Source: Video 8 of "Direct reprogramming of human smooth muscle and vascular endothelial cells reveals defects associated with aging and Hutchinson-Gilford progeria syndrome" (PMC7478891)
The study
The authors turn human skin fibroblasts into induced smooth muscle cells (iSMCs, by expressing EGFP-MYOCD) or induced endothelial cells, from young, old and HGPS donors (LMNA mutation), and test gene expression and vascular permeability in microfluidic devices.

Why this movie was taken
It is one of three permeability movies with HGPS iSMCs: untreated (Video 6), BMP4 blocking antibody (Video 7) and Jagged 1 blocking antibody (this one; 1 µg/ml, from one day after iSMC seeding, renewed daily). iSMCs sit in a fibrin matrix in a central channel; vascular endothelial cells line its interface with a lateral channel. Red is 70 kDa fluorescent dextran, injected into the lateral channel; cells are not labelled in this view. Single panel, live confocal imaging. Stacks were taken every 3 min according to the methods; the file has about 5 distinct frames repeated over 149. No clock or scale bar; channels are 200 µm thick.

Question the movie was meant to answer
Does the dextran signal change across the interface over time when HGPS iSMCs are treated with the Jagged 1 antibody, and if so where and how much?

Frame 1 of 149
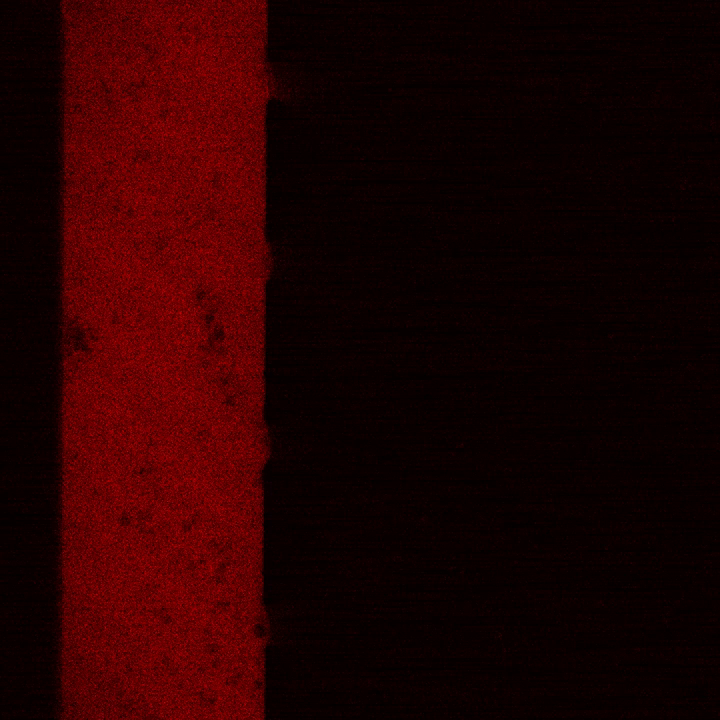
This device models a vessel wall in which endothelial cells form the barrier and smooth muscle cells influence it from the tissue side. Endothelial cells line the boundary between the lumen-like lateral channel and the fibrin holding HGPS iSMCs. In intact endothelium, junctions such as those built on VE-cadherin restrict albumin-sized molecules, and 70 kDa dextran reports that restriction. Fibrin itself should slow dextran only modestly, so the endothelium is the main expected resistance. Jagged 1 is a membrane-bound Notch ligand through which neighbouring vascular cells signal; the antibody tests whether it contributes to how HGPS iSMCs affect the barrier.

At this first time point, dextran fills the lumen fairly evenly and the iSMC matrix is almost empty of it, so a steep gradient is already pressing on the endothelium. The matrix side bulges slightly at four regularly spaced sites, probably the openings between device posts where endothelium meets fibrin; the straight stretches between are probably solid wall. A faint haze extends past the uppermost opening, with weaker traces at the others, so a little dextran may already be crossing there, although out-of-focus light could contribute. Small dextran-excluding spots in the lumen are probably endothelial cells on the channel surface or loose cells.

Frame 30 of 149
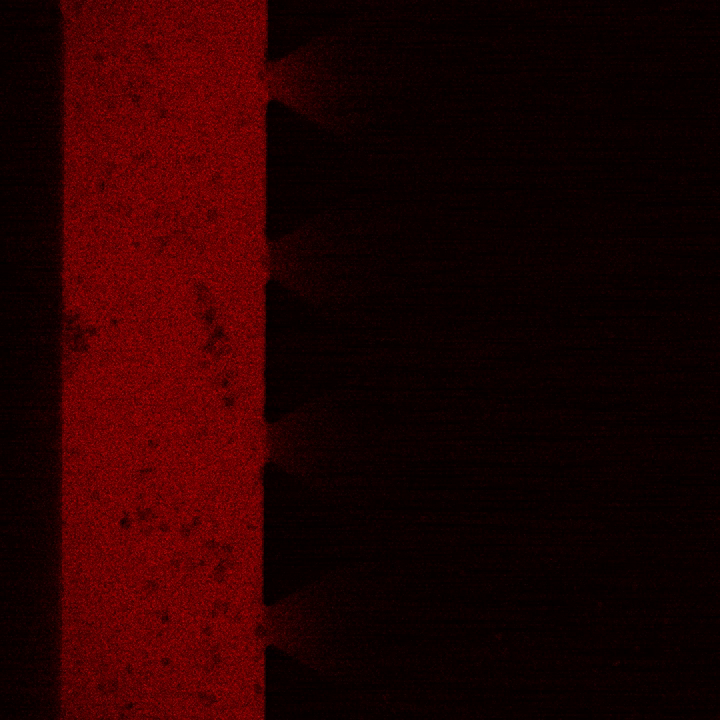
The endothelium is letting some dextran through, at all four openings and to unequal degrees. A wedge of tracer now widens from each opening into the iSMC matrix, strongest at the uppermost, next at the lowest and weaker at the middle two. The stretches between stay dark, which supports reading them as solid posts, and the straight flanks of the wedges suggest that tapered post walls set their shape. The growth of the early haze makes real leakage more likely than out-of-focus light alone.

Just inside the interface, dextran reaches about a third of the lumen signal at three openings but just over half at the uppermost, and it fades with depth. That drop suggests the endothelium still restricts the tracer, least well at the uppermost opening, while what passes probably diffuses through fibrin between the iSMCs. Uneven junctions or cell coverage could explain the differences, as could small pressure differences driving flow. The lumen remains full, so the driving gradient persists. The earlier dextran-excluding clusters stay in place, favouring attached cells, and more spots now stand out around them; cells may have settled there, though better mixing of tracer or slight refocusing could also reveal them. Without the untreated movie, none of this can be credited to Jagged 1 blockade.

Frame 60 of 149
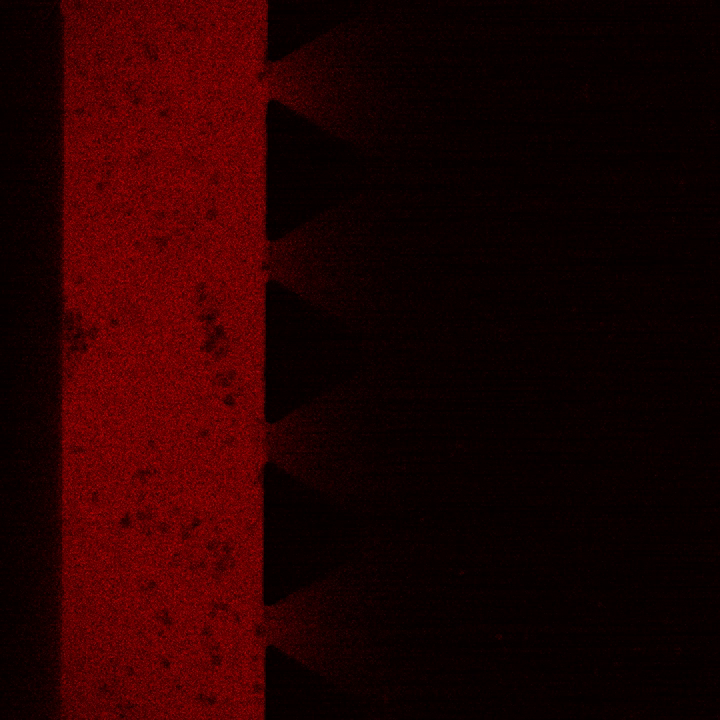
The endothelium keeps leaking dextran, and the tracer moves deeper into the iSMC matrix at all four openings. The lowest opening now passes about as much new tracer as the uppermost, while the two middle openings, though their plumes are clear, gain only about 60% as much. The lining therefore leaks along its whole length at different local rates, rather than at one torn site.

The dark stretches between plumes keep sharp, straight sides, as expected of solid tapered posts, and the widening space between them dilutes tracer with depth.

The advance slows as it goes: the edge of each plume gained roughly half to two-thirds of the distance it covered in the previous step. That fits diffusion, in which distance grows with the square root of time, although without a scale bar the speed cannot be checked against the known mobility of dextran and slow flow remains possible. Just inside the mouths, signal is about 40% of the lumen's at the middle openings, half at the lowest and above 60% at the uppermost, so the endothelium probably still resists entry, unevenly. Dextran-excluding spots at some openings may be endothelial cells. Most of the matrix is still nearly tracer-free.

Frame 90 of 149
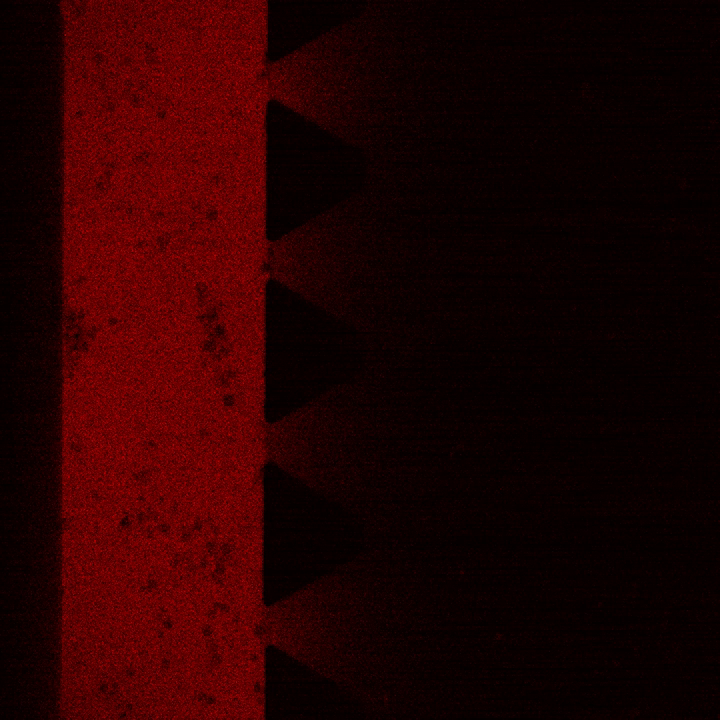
The endothelium goes on leaking at a steady overall rate, with no sign that the barrier gives way at any one opening. The change is local: the two middle openings, which had lagged, now add tracer at about 80 to 90% of the uppermost opening's rate. Dextran has built up between the posts and reaches past their inner ends, where the four plumes are starting to blend into one faint haze along the edge of the iSMC channel. The tracer-free posts stand out with blunt inner ends, which confirms that they are solid and that tracer reaches the matrix through the openings.

The uppermost and lowest openings still hold the most tracer, so early differences in local resistance remain visible, probably from uneven junctions or cell coverage. Just inside the mouths, signal is now about half of the lumen's at the middle openings and 60 to 70% at the other two, so the barrier looks partial, especially at the uppermost. At the upper of the two middle openings, the mouth itself excludes dextran and the fibrin just behind it is brighter, as expected if cells span that opening and tracer slips around or between them. The lumen stays about as full as before, so the leak has barely drawn down its supply. The deeper iSMC matrix remains nearly tracer-free.

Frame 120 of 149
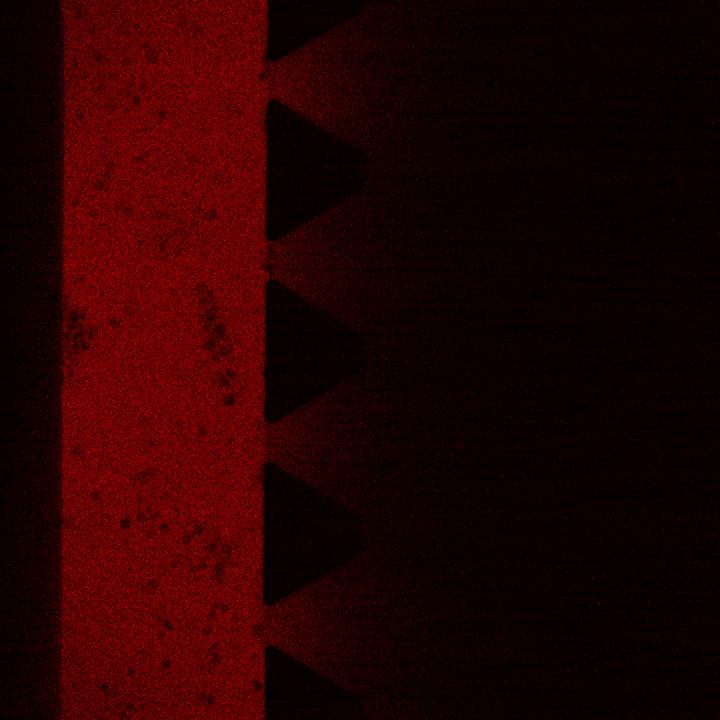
The endothelium keeps leaking dextran without a burst or a slowdown: the matrix gains about as much tracer as in each earlier step. The four openings now contribute at similar rates, though the uppermost still leads and has let through the most in total. The plumes brighten along most of their length and the shared haze past the posts reaches deeper, while the thin rim just inside the mouths rises only a little. Near the rim, entry and diffusion into the widening fibrin are probably approaching balance, which should not be read as the barrier tightening, since total entry has not fallen.

Just inside the mouths, tracer stands at roughly half of the lumen signal at the middle openings, a little over 60% at the lowest and nearly three-quarters at the uppermost. In the companion movie of untreated HGPS iSMCs, the mouths rise to about the lumen level by the same image, so fibrin and posts alone do not impose the drop seen here and a partial cell barrier probably persists. The lumen still supplies tracer at a nearly constant level, and most dextran-excluding cell clusters hold their places. The untreated movie takes up about three times as much tracer, which fits a tighter barrier under Jagged 1 blockade, but one device per condition cannot establish it.

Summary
The device models a vessel wall: a dextran-filled lumen, endothelium lining the openings between solid posts, and fibrin holding HGPS iSMCs. With five distinct frames and the stated 3-min interval, the movie spans about 12 min, though no clock confirms this. At the start (frame 1), the endothelium faced a steep dextran gradient and the matrix was almost empty. By about 3 min (frame 30), tracer had crossed at all four openings, most at the uppermost and least at the middle two. At about 6 min (frame 60), the lowest opening matched the uppermost's rate while the middle two lagged. By about 9 min (frame 90), the middle two had sped up and the plumes began to merge past the posts. By about 12 min (frame 120), the shared haze was deeper and the rims of the mouths had nearly levelled. Total entry was steady throughout, and no opening showed a sudden breach. The lumen lost only about 5% of its signal. The mouths stayed below the lumen level, suggesting a partial barrier, with diffusion through fibrin probably carrying tracer inward.

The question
Yes: dextran rises on the matrix side when HGPS iSMCs are treated with the Jagged 1 antibody. It reaches the matrix only through the four openings, is clear by frame 30, and rises at each new image. By frame 120, signal just inside the mouths is about half of the lumen's at the middle openings, 63% at the lowest and 74% at the uppermost, after background subtraction. It falls to 10% of the lumen's at about two-thirds of a lumen width and is near background beyond one lumen width. Measured the same way, untreated Video 6 has mouths near lumen level by its last image and about three times the tracer gain; Video 7 (BMP4 antibody) gains about 40% less than this movie. That fits reduced leakage under Jagged 1 blockade, more so under BMP4 blockade. But each is one representative device, brightness is uncalibrated, and injection timing may differ. Replicates, an isotype control and matched imaging are needed.

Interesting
1. The endothelium leaks unequally early (frame 30), then the middle openings catch up in rate (frame 90) but not in total. Local junction quality or cell coverage could differ, but so could small pressures or delivery of dextran. I am confident in the difference, unsure of its cause. VE-cadherin and nuclear staining of the same openings, with pressures equalised, would test it.

2. The rims of the mouths nearly level off (frames 90 to 120) while total entry stays constant, so the endothelium is probably not tightening; entry may be approaching balance with diffusion into widening fibrin. Steady uptake alone does not prove a barrier, since the far leakier untreated movie also takes up tracer steadily; its filled mouths are the better evidence that cells cause the drop here. I am moderately confident. A diffusion model of the real geometry and a cell-free fibrin control would separate barrier from gel resistance.

3. Dextran-excluding clusters keep their places in the lumen, and more spots stand out from frame 30 than at the start. At one middle opening the mouth stays darker than the fibrin behind it (frames 90 and 120), as if cells span it. They are probably attached or settled cells, perhaps rounded endothelium; whether they mark damage is a guess. Endothelial and viability markers, with stacks through the full channel depth, would identify them. A dim haze outside the lumen's far wall, absent from the two companion movies, is probably seepage in the device.

